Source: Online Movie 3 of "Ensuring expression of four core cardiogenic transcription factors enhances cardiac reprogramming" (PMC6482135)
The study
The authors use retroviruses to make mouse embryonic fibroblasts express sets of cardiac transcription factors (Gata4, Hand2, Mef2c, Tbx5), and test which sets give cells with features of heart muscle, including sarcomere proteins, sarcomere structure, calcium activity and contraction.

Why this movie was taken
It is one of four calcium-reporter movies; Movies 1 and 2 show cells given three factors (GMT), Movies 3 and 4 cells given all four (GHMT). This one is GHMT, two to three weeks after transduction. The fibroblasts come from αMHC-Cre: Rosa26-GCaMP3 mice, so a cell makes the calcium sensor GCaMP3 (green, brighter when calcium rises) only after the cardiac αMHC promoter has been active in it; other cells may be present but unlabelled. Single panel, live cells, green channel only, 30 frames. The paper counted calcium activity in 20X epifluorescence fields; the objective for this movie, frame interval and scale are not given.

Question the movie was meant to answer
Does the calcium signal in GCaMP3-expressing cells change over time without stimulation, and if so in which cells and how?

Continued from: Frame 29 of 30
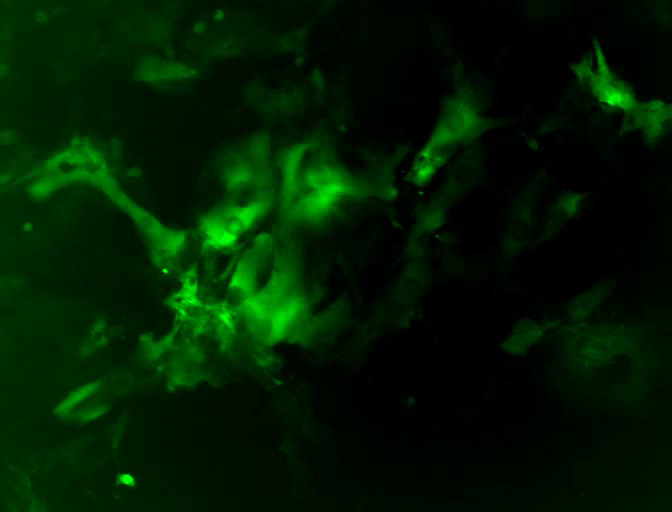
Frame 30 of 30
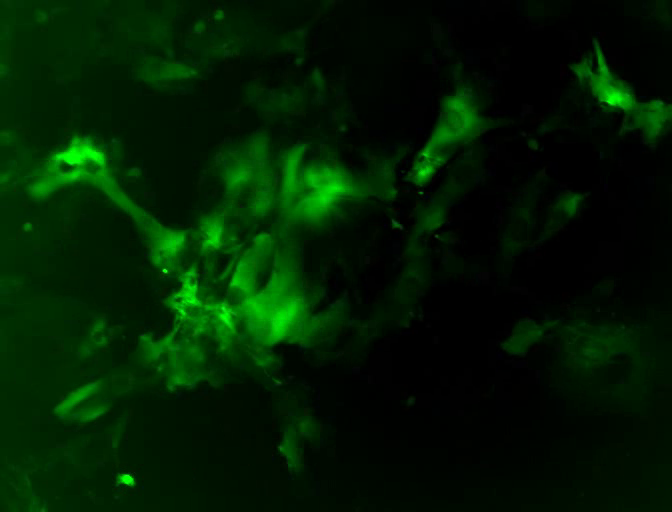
The lower cell starts its seventh rise at the usual outer end, with calcium rising at the tip and in a fainter patch just inward while the rest stays near rest. This comes five to six frames after the sixth rise began, so the same site again paces the cell, if only approximately.

The long cell's far end surges around its dark ovals with no matching stalk flare, a fourth peak on alternate frames since 24, so it probably has its own release site. In the upper cluster, the perinuclear flare falls to a focus within one frame, while its broad neighbour stays high.

Across the movie, labelled cells signal without stimulation, locally, repeatedly and mostly out of step, with rapid clearance. Probably this is intracellular store release; transients that start at one site and cross part of a cell are unlike the near-uniform ones of a mature myocyte. In differentiating human cardiac stem cells, similar spontaneous calcium oscillations occur without contraction and depend on the sodium-calcium exchanger and IP3-sensitive stores (PMC7646077), so such activity need not mean a working myocyte. Other cells hardly change, coupling remains unproven, and no contraction is evident.

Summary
Mouse fibroblasts given Gata4, Hand2, Mef2c and Tbx5 carry GCaMP3 only if the αMHC promoter has been active in them, so each visible change reports cytosolic calcium in a cell with that history. Many of these cells repeatedly raise and clear calcium, probably by releasing it from internal stores and pumping it back or out.

The cell below the cluster is the clearest oscillator. It rises seven times, every four to six frames, and its outer end leads. Pulses alternate: the second, fourth and sixth also fill the stretch nearest the cluster (8, 17, 27), while the first, third and fifth die partway (4, 12, 22). The long cell's stalk surges strongly in 7, 13 and 17, always between the same borders, while its far end peaks separately, on alternate frames from 24 to 30. Three upper-cluster cells rise irregularly around their nuclei. A cell to the right repeatedly starts on one side and fills around its nucleus (6–7, 20–21, 26–27), and another flares in 9 and 16. Neighbours mostly keep their own timing, and no contraction is evident. Without a frame interval, true rates and wave speeds are unknown.

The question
Yes: calcium changes over time in GCaMP3-expressing cells, with no stimulation described. The movie answers this clearly for whether and where, but only partly for how. The active cells include the lower cell (dark in 1, outer body bright in 25, tip rising again in 30), the long cell's stalk (17) and far end (30), upper-cluster cells (29), and cells to the right (9, 27). Other labelled cells barely change. Signals are local, repeated, reversible and mostly asynchronous; some travel along cells. The movie does not identify the calcium source, show electrical excitation or coupling, or establish a functional myocyte state. It cannot attribute the activity to the four factors: cells given only three (Online Movie 1) also signal spontaneously, and none of the movies is described as an untransduced control.

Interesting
1. The lower cell's tip starts every pulse, yet only every second pulse is joined by its inner stretch, where the inner end lights before the middle (16–17, 26–27). The inner stretch may be a release domain that recovers more slowly, or an overlapping cell firing at half the rate. I am confident of the pattern over six pulses, not of the cause. Membrane labelling would separate the two; faster imaging with a store-calcium sensor, and IP3-receptor or ryanodine-receptor block, would test slow refilling.

2. The long cell's stalk and far end fire separately. The stalk's surges share fixed borders (7, 13, 17) and surround a faint dark oval, probably a nucleus, so I lean toward two overlapping cells; two release domains in one cell remain possible. Membrane labelling with confocal stacks, or dye filling of one part, would decide.

3. The process between the lower cell and the upper cluster lit away from the lower cell in 8–10, suggesting relay through gap junctions or ATP, but lit from its upper end in 25–26, before the inner stretch fired strongly. It then preceded a strong flare in the upper-cluster cell it meets (29). Confidence in any relay is low. Fast imaging with local calcium uncaging in the lower cell should show whether neighbours follow; gap-junction blockers and apyrase would then separate the routes.

